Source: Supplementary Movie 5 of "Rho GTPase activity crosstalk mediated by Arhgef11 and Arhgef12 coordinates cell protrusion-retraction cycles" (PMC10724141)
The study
The authors use activity sensors and rapid perturbations in cultured mammalian cells to ask how the Rho GTPases Rac, Rho and Cdc42 influence one another, and how their activities relate to changes in cell shape.

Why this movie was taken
It follows Rho activity in a spontaneously moving A431 cell (human cell line), with no perturbation described. Single-panel TIRF movie, so only signal close to the glass is seen. Green: mCherry-2xRhotekin-GBD, a sensor that is recruited to the plasma membrane by active Rho (RhoA, RhoB or RhoC). Magenta: cytosolic mCitrine, a cell volume marker that shows the cell attachment area; it does not report Rho activity. Overlap of green and magenta looks pale or white. Stated frame rate 6 per min; the printed clock (min:s) runs from 00:00 to 29:50. The file has 152 frames, fewer than this rate would give, so use the clock for times. No scale bar is visible; the paper gives 0.26 µm/pixel for its images, but whether this holds for the movie file is not stated.

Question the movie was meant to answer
Where and when does the Rho sensor signal change, and how, if at all, does this relate to movements of the cell edge?

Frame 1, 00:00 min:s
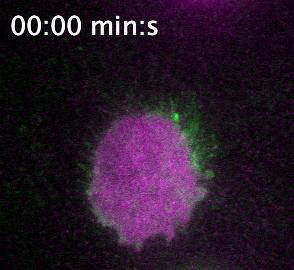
This A431 cell, from a human epidermoid carcinoma line, changes shape by balancing actin-driven protrusion against actomyosin contraction. Rho helps set that balance: GEFs load it with GTP and GAPs switch it off. Active Rho is known to drive myosin II contraction through ROCK and actin assembly through formins such as mDia, so it could accompany either retraction or protrusion. The Rhotekin domains bind Rho-GTP, so sensor gathering at the basal membrane reports where Rho is active, while cytosolic mCitrine outlines the attached cell body. The movie asks whether spontaneous Rho activity precedes, accompanies or follows edge movement.

The cell already looks asymmetric. Sensor is concentrated along one flank, in a bright spot at the margin and in fine strands extending beyond the mCitrine-filled body. The strands resemble retraction fibres, so this flank has probably withdrawn recently with Rho active there, but one frame cannot show direction. Such thin membrane holds little cytosol, so some of its sensor-rich look may reflect membrane content rather than Rho-GTP. The opposite end has an irregular, lobed margin with only a faint sensor rim, as does the small projection beside the bright flank; these could be protruding or partly retracted. Across the central attachment area, mCitrine dominates, with no distinct sensor focus.

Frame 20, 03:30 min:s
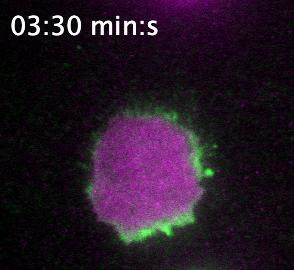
The cell now switches on Rho along its formerly lobed end, and its cytoplasm begins to draw back there. Sensor is already rising along this margin by 00:20, while small lobes reshape but the longest tips have not yet pulled in; mCitrine starts to withdraw at about 00:50. Sensor then spreads from the lobe tips into a nearly continuous, bright band by 03:30. The outer fringe of the band moves little, and the gaps between lobes fill with sensor, so the membrane edge straightens. Inside it, mCitrine withdraws steadily, by roughly 1–3 µm if the paper's pixel size applies. Rho therefore rises just before, or with, the withdrawal. ROCK–myosin contraction could be pulling the body in from a rim still held by adhesions, with mDia perhaps assembling actin there; neither is labelled. Cytosol leaving a thinning rim could make it look sensor-rich, but the strong brightening suggests real recruitment.

The originally active flank behaves differently: its strands fade and the cell body spreads slightly over that ground, yet its margin stays sensor-rich. Rho signal here is thus not confined to retracting edges.

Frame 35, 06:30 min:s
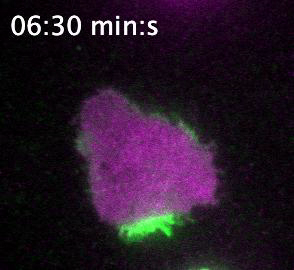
The cell is now polarising: it concentrates active Rho at one end and lowers it along edges that advance. Across the originally active flank, sensor fades from the part nearest the small projection as mCitrine-filled cytoplasm pushes out there, clearly by 05:30. A second protrusion grows from the far end between 04:00 and 06:30 with little sensor. Rac-driven Arp2/3 actin assembly probably powers both, and might oppose Rho locally, but neither is labelled.

At the Rho-rich end, sensor brightens to the limit of the display while the outer membrane fringe barely moves, yet mCitrine keeps drawing back beneath it, by a further 1–2 µm if the paper's pixel size applies. One corner of the band then pulls away between 05:30 and 06:30, leaving faint wisps, and the remaining signal is narrower and very intense. Strong Rho activity thus accompanies steady withdrawal of the cell body, while the edge lets go later and only in one place. This fits ROCK–myosin tension building against adhesions until some release. Cytosol-poor membrane may exaggerate the contrast.

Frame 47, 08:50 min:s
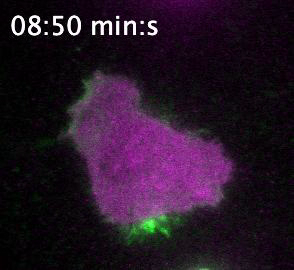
The cell now begins to lower Rho activity at its retracting end while cytoplasm there is still drawing in. From about 07:00 the sensor-rich rim resolves into anchored strands around a shrinking core, and by 08:50 both are dimmer. The strand tips barely move, but the mCitrine-filled margin withdraws by about another micrometre, if the paper's pixel size applies, leaving retraction fibres between it and the adhesions. GAPs may be starting to switch Rho off as tension is released, although loss of membrane near the glass would also dim the sensor.

On the original flank, the remaining Rho rim disappears by about 07:20 as the margin there sinks inward, so this small withdrawal goes with falling rather than rising Rho. The projection beside it keeps advancing, and the far-end protrusion also extends, both with little sensor and probably through Rac and Arp2/3. The sinking flank between them becomes concave.

By 08:30–08:50, one side of the far-end protrusion becomes ragged, its mCitrine thins and a faint sensor rim appears. This could be Rho activation starting a new retraction, but thin membrane could look similar, and the edge has not clearly withdrawn yet.

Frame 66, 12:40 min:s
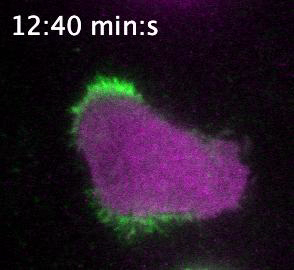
The cell now turns its far-end protrusion into a second Rho-rich, contracting end. The faint rim noted at 08:50 was therefore the start of real Rho activation. Sensor strengthens along the ragged side by 09:30, reaches the tip by 10:00 and forms a continuous cap by 10:50. At the tip, mCitrine holds its position until about 10:00, then draws back slowly but without pause while sensor keeps brightening to 12:40. Here Rho activation leads the withdrawal of cytoplasm by about a minute and keeps building during it. The outermost sensor-rich fringe moves little, suggesting membrane still held by adhesions while ROCK–myosin probably pulls the cell body inward.

At the older retracting end, the bright core persists to about 10:00 and the cytoplasm goes on withdrawing until about 10:30. Its sensor then dims and spreads along the neighbouring margin, which stops moving.

Opposite these two ends, the projection keeps advancing and broadens with little sensor at its front. A faint sensor patch appears on its shoulder at about 09:20 and lingers to about 12:20, while the shoulder margin stays still. Advance where Rho is low and arrest where it persists fit local Rho opposing protrusion, which is probably Rac-driven.

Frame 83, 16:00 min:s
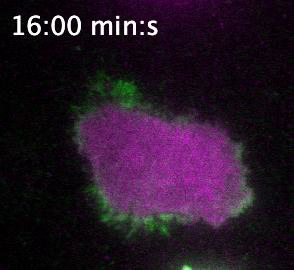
The cell now completes a cycle of Rho activation, withdrawal and Rho loss at its far-end cap. Withdrawal there speeds up sharply from about 12:40 and most of it is done by 14:40, roughly four minutes after sensor first rose. Sensor peaks within this phase, between 13:20 and 14:00, as it condenses into an intense patch, then drops quickly as the withdrawal ends. By 16:00 only a dim patch and wisps remain beyond the body, probably membrane still tethered by adhesions. GAPs may be ending the ROCK–myosin pull, though membrane peeling from the glass would also dim the sensor. On the cap's side, cytoplasm re-spreads slightly after sensor declines.

The projection shows that Rho can also fire briefly near a leading edge. One corner lights up at 13:50, is brightest around 14:20–14:30 and fades by 15:30, as that corner rounds off and cytoplasm fills the neighbouring concave margin. A pale rim then appears along the front, perhaps fresh Rho activation or just thin membrane.

The older retracting end keeps its strands with little net movement, although its sensor remains above that of advancing edges, so moderate Rho there no longer produces retraction.

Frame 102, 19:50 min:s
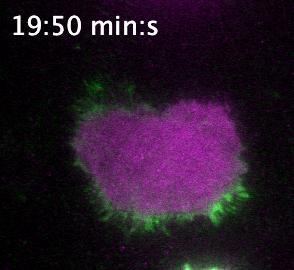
The cell now redirects its advancing projection, with one corner of the front becoming Rho-rich and contractile while cytoplasm pushes out on the opposite shoulder. The pale rim at 16:00 was the start of real Rho activation at the corner nearest the older retracting end. Sensor strengthens there by 16:40, while mCitrine still fills much of the corner, and becomes an intense band by 17:20–18:00. mCitrine withdraws from about 17:20, fastest around 18:30–19:30, so Rho rises first and stays high during withdrawal. By 19:50 the band has split into strands whose outer tips have barely moved, probably membrane held by adhesions as ROCK–myosin pulls the body inward.

The opposite shoulder bulges outward steadily from 16:00 with little sensor, at about 1.5 µm per minute if the paper's pixel size applies. Rac–Arp2/3 assembly probably drives it. Cytoplasm squeezed from the contracting corner could contribute later, but the bulge starts more than a minute before that corner withdraws.

At the far end, the old cap fades to wisps with little body movement, while sensor persists at the older retracting end around a nearly stationary margin.

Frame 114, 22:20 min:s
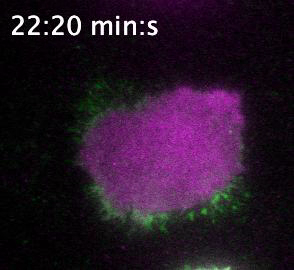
The cell now moves away from its contracting corner, advancing the opposite shoulder while Rho activity at that corner runs down. Sensor stays intense there and spreads slightly along the adjoining margin at 20:20–20:40. It then fades from about 21:00 to roughly half, leaving scattered spots and short strands by 22:20. mCitrine keeps pulling back throughout, by about another 2 µm if the paper's pixel size applies, at a slower pace than before. Rho at this corner therefore falls before withdrawal has ended, perhaps because tension already built up, or contraction elsewhere, keeps drawing the body in. The residual spots lie beyond the body, probably in membrane tethered at old adhesions, and its peeling from the glass would also lower the signal.

The shoulder extends a sharp, mCitrine-rich corner by 20:20, then two lobes whose gap partly fills by 22:20, with no clear sensor at its front. Rac–Arp2/3 probably drives this. Cytoplasm also fills the concave margin toward the old cap as the faint sensor rim there dims, repeating the link between low Rho and protrusion.

At the old cap, the body withdraws slightly beside weak strands, while the older retracting end remains sensor-rich and almost stationary.

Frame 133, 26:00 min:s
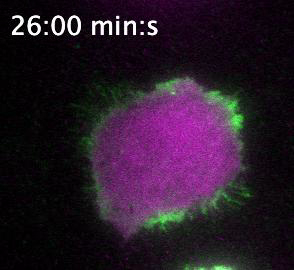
The cell now turns its newest protrusion into a Rho-rich, contracting margin, repeating the switch seen at earlier fronts. At the lobe nearer the previously contracting corner, faint sensor appears around 22:50–23:20 while mCitrine still largely fills it. Sensor then becomes a bright band by 24:00–24:30 and condenses into intense patches by 26:00. Cytoplasm begins to thin and draw back by about 23:20 and continues slowly to 26:00, by about 2 µm in all if the paper's pixel size applies. Rho thus rises just before or with the first withdrawal and keeps building while the lobe yields only slowly. The outer fringe moves little, probably held by adhesions against ROCK–myosin tension.

The neighbouring lobe keeps extending with little sensor until about 24:50. Its mCitrine then thins, and sensor gathers by 25:30 on the side facing the old cap. Rho activation seems to be starting there as protrusion ends, though thin membrane may exaggerate it.

The older retracting end divides its behaviour: one stretch of rim brightens, while beside it a sensor-poor point of cytoplasm pushes out by 25:30, perhaps Rac-driven. The body also draws back along the old cap and the margin below it, where sensor is weak, so withdrawal need not be driven by strong local Rho.

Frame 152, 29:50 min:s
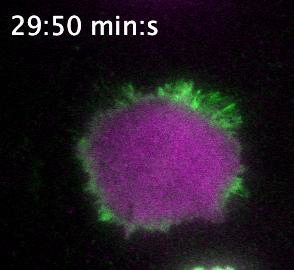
The cell now converts its whole two-lobed front into one Rho-rich, contracting margin. The neighbouring lobe confirms the Rho activation suspected at 26:00: sensor spreads across its tip by 27:20 as mCitrine leaves it, then remains strong. Both lobes withdraw to 29:50, fastest after about 28:30 and so several minutes after Rho rose in them. They leave sensor-bright, radial strands whose tips barely move, consistent with ROCK–myosin pulling the body from membrane held at adhesions.

At the older retracting end, the cytoplasmic point shrinks as sensor spreads around it by 27:20. Beside it, cytoplasm refills the strands of the previously contracting corner by 28:00. The rim there then divides: one part condenses into a Rho-rich patch as its cytoplasm draws in slightly, while a sensor-poor corner pushes out by 29:20, probably Rac-driven.

The margin below the old cap also advances slowly, with only weak sensor. Overall, strong Rho most often starts before or with withdrawal and persists through much of it, but the movie shows correlation, not cause.

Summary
This A431 cell changes shape by alternating protrusion and contraction around its edge. Active Rho is known to drive myosin II through ROCK, and formin-driven actin assembly; Rac–Arp2/3 probably powers the protrusions. Neither pathway is labelled here. At 00:00 Rho was active along one flank. By 03:30–06:30 it had built into an intense band at the opposite end, where cytoplasm withdrew steadily until about 10:30, while sensor-poor protrusions grew elsewhere. The far-end protrusion became Rho-rich from about 08:40, withdrew slowly from 10:00 and fast from 12:40 to 14:40, and lost most of its sensor by 16:00. The large side projection advanced until about 13:00–15:00; one corner then became Rho-rich from about 16:00 and withdrew from 17:20 until past 22:00. The opposite shoulder advanced steadily from 16:00 and formed two lobes by 22:20; both turned Rho-rich and withdrew between about 23:00 and 29:50, fastest at the end. With successive fronts turning into contracting edges, the cell travelled little overall, though its attached area grew by roughly 30–40%, and it ended rounder, with several separate Rho-rich margins.

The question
The movie answers this partly. Strong sensor sits mainly at withdrawing margins and their tethered strands (06:30, 13:30, 29:50), while most advancing fronts have little (06:30, 22:20). Around the whole edge, sensor level and edge velocity are most strongly anticorrelated with no delay (r about −0.5). In single events, sensor begins to rise before or with withdrawal: by about half a minute at the first Rho-rich end, and by about a minute at the far end (08:40–10:00) and the projection's corner (16:00–17:20). The fastest withdrawal comes later still, and Rho fades as it ends or before it ends (14:00–15:20, 21:00–22:20). Endothelial cells behave similarly: Rho rises before retraction, peaks about two minutes into it and falls before it is complete (PMC11378911). There are exceptions. The original flank spread with high sensor at 02:00–04:30 and sank inward as it lost sensor at 06:00–08:00; the older retracting end stayed sensor-rich but nearly stationary from about 10:30 to 23:00; and the margin around the old cap withdrew with weak sensor (21:30–26:00). Thin, cytosol-poor rims may exaggerate the signal, but they are unlikely to explain the whole pattern: in the study's Rac-sensor movie of another A431 cell, sensor level instead correlates positively with edge advance. Without perturbation, causation remains open.

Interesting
Three protrusions became Rho-rich roughly five to eleven minutes after they began growing. Protrusion may trigger delayed Rho activation, for example through a Rac-responsive GEF. Membrane tension is another candidate; in other cells Rac-driven protrusion raises it and activates Rho, though at the opposite side (PMC13279283). The sequence is fairly certain; the mechanism is a guess. Local optogenetic Rac activation with Rho imaging, with or without GEF knockdown, would test it.

Sensor-rich strands kept nearly fixed tips as cytoplasm withdrew (06:30–08:50, 19:50, 29:50). Active Rho may persist in adhesion-tethered membrane, or the strands may simply be rich in membrane. The tethering is likely; the Rho reading is less sure. A membrane marker, a binding-deficient sensor and labelled paxillin would separate these.

The older retracting end stopped moving at about 10:30 yet kept moderate Rho, whereas the body drew back around the old cap with weak sensor. Adhesion strength or distant contraction may decide where the cell yields. Confidence is moderate; traction-force imaging and local ROCK inhibition would test it.

